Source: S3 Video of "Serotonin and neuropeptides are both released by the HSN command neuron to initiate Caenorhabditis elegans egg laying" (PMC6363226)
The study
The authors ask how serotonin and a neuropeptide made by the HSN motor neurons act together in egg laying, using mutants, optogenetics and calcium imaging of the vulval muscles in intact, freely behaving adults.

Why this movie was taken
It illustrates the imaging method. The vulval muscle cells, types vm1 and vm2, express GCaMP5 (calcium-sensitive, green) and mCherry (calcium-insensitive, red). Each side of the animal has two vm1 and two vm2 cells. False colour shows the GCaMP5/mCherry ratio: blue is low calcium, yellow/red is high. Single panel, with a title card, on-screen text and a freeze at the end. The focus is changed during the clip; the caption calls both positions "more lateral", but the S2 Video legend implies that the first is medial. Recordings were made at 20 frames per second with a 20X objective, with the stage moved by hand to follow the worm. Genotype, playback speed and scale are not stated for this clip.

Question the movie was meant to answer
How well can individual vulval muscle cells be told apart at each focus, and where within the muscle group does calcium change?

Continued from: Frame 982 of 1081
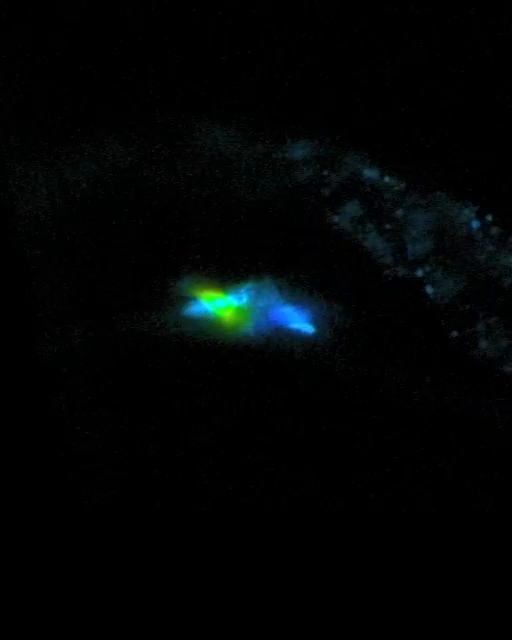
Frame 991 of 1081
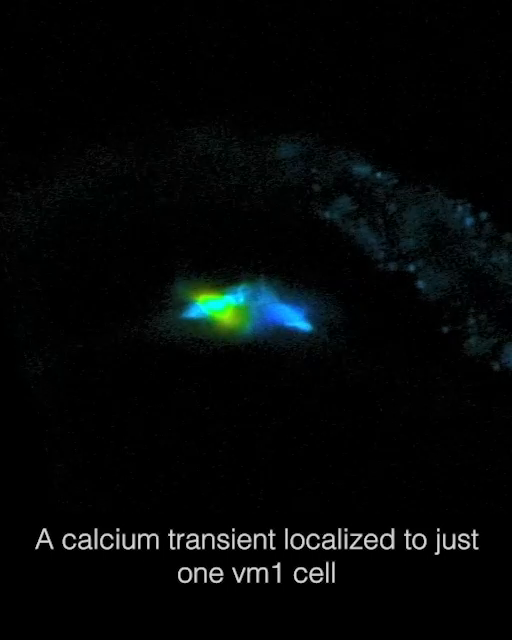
The vm1 cell's calcium stays high through the few live frames here. Its GCaMP5/mCherry ratio even edges up at both ends, the outer prong and the part near the ventral lips. The crossing strand, probably vm2, keeps a low ratio in sharp focus. Gap junctions have therefore not visibly carried excitation from vm1 into vm2, or across to the other group, which also stays low.

The authors' text names one vm1 cell, which supports my assignment, although the matching vm1 on the far side of the animal could be hidden out of focus. In other work, the locomotion neurons VB6 and VA7 innervate vm1, which the VC neurons do not, and vm1 twitches as the adjacent ventral body wall muscles contract (PMC5142809). The worm's ventral bend is still tightening here, so such an input could be exciting vm1 without HSN or VC recruiting vm2; that is a guess, since no neuron is imaged. The vulva does not open. The later frames are probably a held image, so they show neither how long calcium stays high nor whether vm2 joins later.

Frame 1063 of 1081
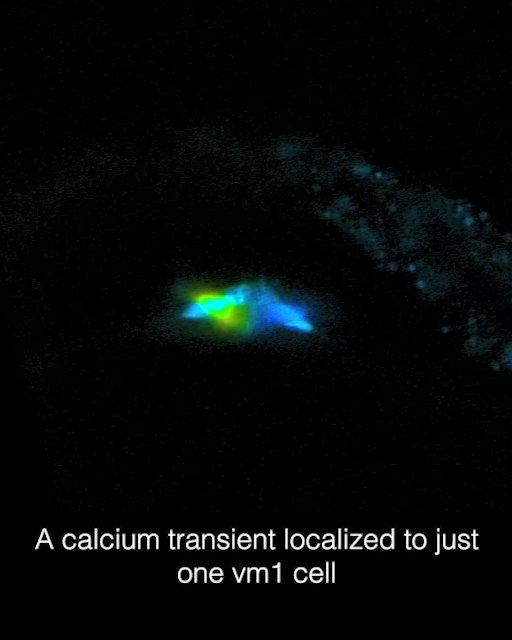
The vulval muscles show no new activity: the high-ratio vm1 strand, the low-ratio crossing strand and the gut granules all keep the same arrangement, so this is the held final image suspected earlier. It cannot show how long vm1 calcium lasts, whether vm2 joins later or whether the vulva opens.

The frozen moment does show where calcium has risen. The GCaMP5/mCherry ratio is high at both ends of the probable vm1 cell, near its outer attachment and near the ventral lips, so calcium probably rose along its whole length. It looks lower in the middle, where the probable vm2 strand crosses, most likely because light from the quieter cell mixes in.

The vm1 signal is softer than the crisp vm2 strand, so the active cell probably lies slightly out of focus. Anterior and posterior groups therefore separate well, and vm1 from vm2 where they diverge, but left and right vm1 cells remain hard to distinguish.

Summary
The vulval muscles open the vulva when calcium rises in vm1 and vm2 and they contract together; in other work, HSN signalling makes them more excitable. Here they were mostly quiet. The first live stretch, near the vulval slit (about frames 343–418), showed low GCaMP5/mCherry ratios in the anterior and posterior groups and a narrow lumen. As focus moved laterally and back (to about frame 739), the ratio changed modestly with focus. The brightest muscle parts saturate the display, which exaggerates these changes; unsaturated parts barely changed. From about frame 841 the worm tightened its ventral bend, held it, straightened by about frame 930, and bent ventrally again from about frame 941. The muscles shortened, lengthened and shortened with it.

From about frame 960 the ratio jumped in one strand, probably a single vm1 cell. It neared its highest level within about ten frames and was still high when live recording stopped at about frame 987. The crossing strand, probably vm2, and the group across the vulva stayed low. Both groups shortened, starting before the calcium rise, so bending explains most of it. No wide opening or egg appeared, unlike the study's companion clip (S2 Video), where calcium rises in both groups and they separate around an egg release. Held images (about 247–343, 473–565, and 989 to the end) say nothing about timing, and playback speed is unknown.

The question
The movie answers this partly. At the medial focus (frame 343), anterior and posterior groups separate and their arms diverge beside the lumen, but vm1 and vm2 merge farther out and left and right cells probably overlap. The lateral view (frames 472, 934) resolves prongs that probably belong to vm1 and vm2, though they still merge in the muscle body.

Calcium change is clearest at frames 963–987 and in the final held image: it rises along one probable vm1 strand, from outer attachment to ventral lips, while the crossing probable vm2 strand stays low. "Just one vm1 cell" is the authors' label; the opposite-side vm1 could be hidden by depth. No medial transient allows a direct comparison.

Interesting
1. The vm1 rise did not visibly recruit the crossing vm2 strand, although gap junctions connect the two types (PMC3601818). Coupling may be weak, or vm2 may stay below its calcium-entry threshold. I am fairly confident of the local rise, less of the mechanism. Confocal imaging in innexin mutants, and stimulation of vm1 alone, would test it.

2. The transient began as the body bent ventrally again, soon after the muscles reached their longest. This fits input from the locomotion neurons VB6 and VA7, which innervate vm1 (PMC5142809); a delayed response to stretch is an alternative. Confidence is modest: the timing matches that work, but this is one event in the only straighten-and-rebend cycle shown. Aligning many transients to bend phase, then silencing those neurons or immobilising the worm, would test it.

3. Probable vm2 had a higher quiet ratio than probable vm1, clearly in the inner arms at frame 343, even in their unsaturated parts, and only slightly in the ventral strand at frame 934. Resting calcium may differ, but so may reporter expression, depth or channel alignment. Confidence is low. Confocal imaging with a calcium-insensitive GFP control would separate these.

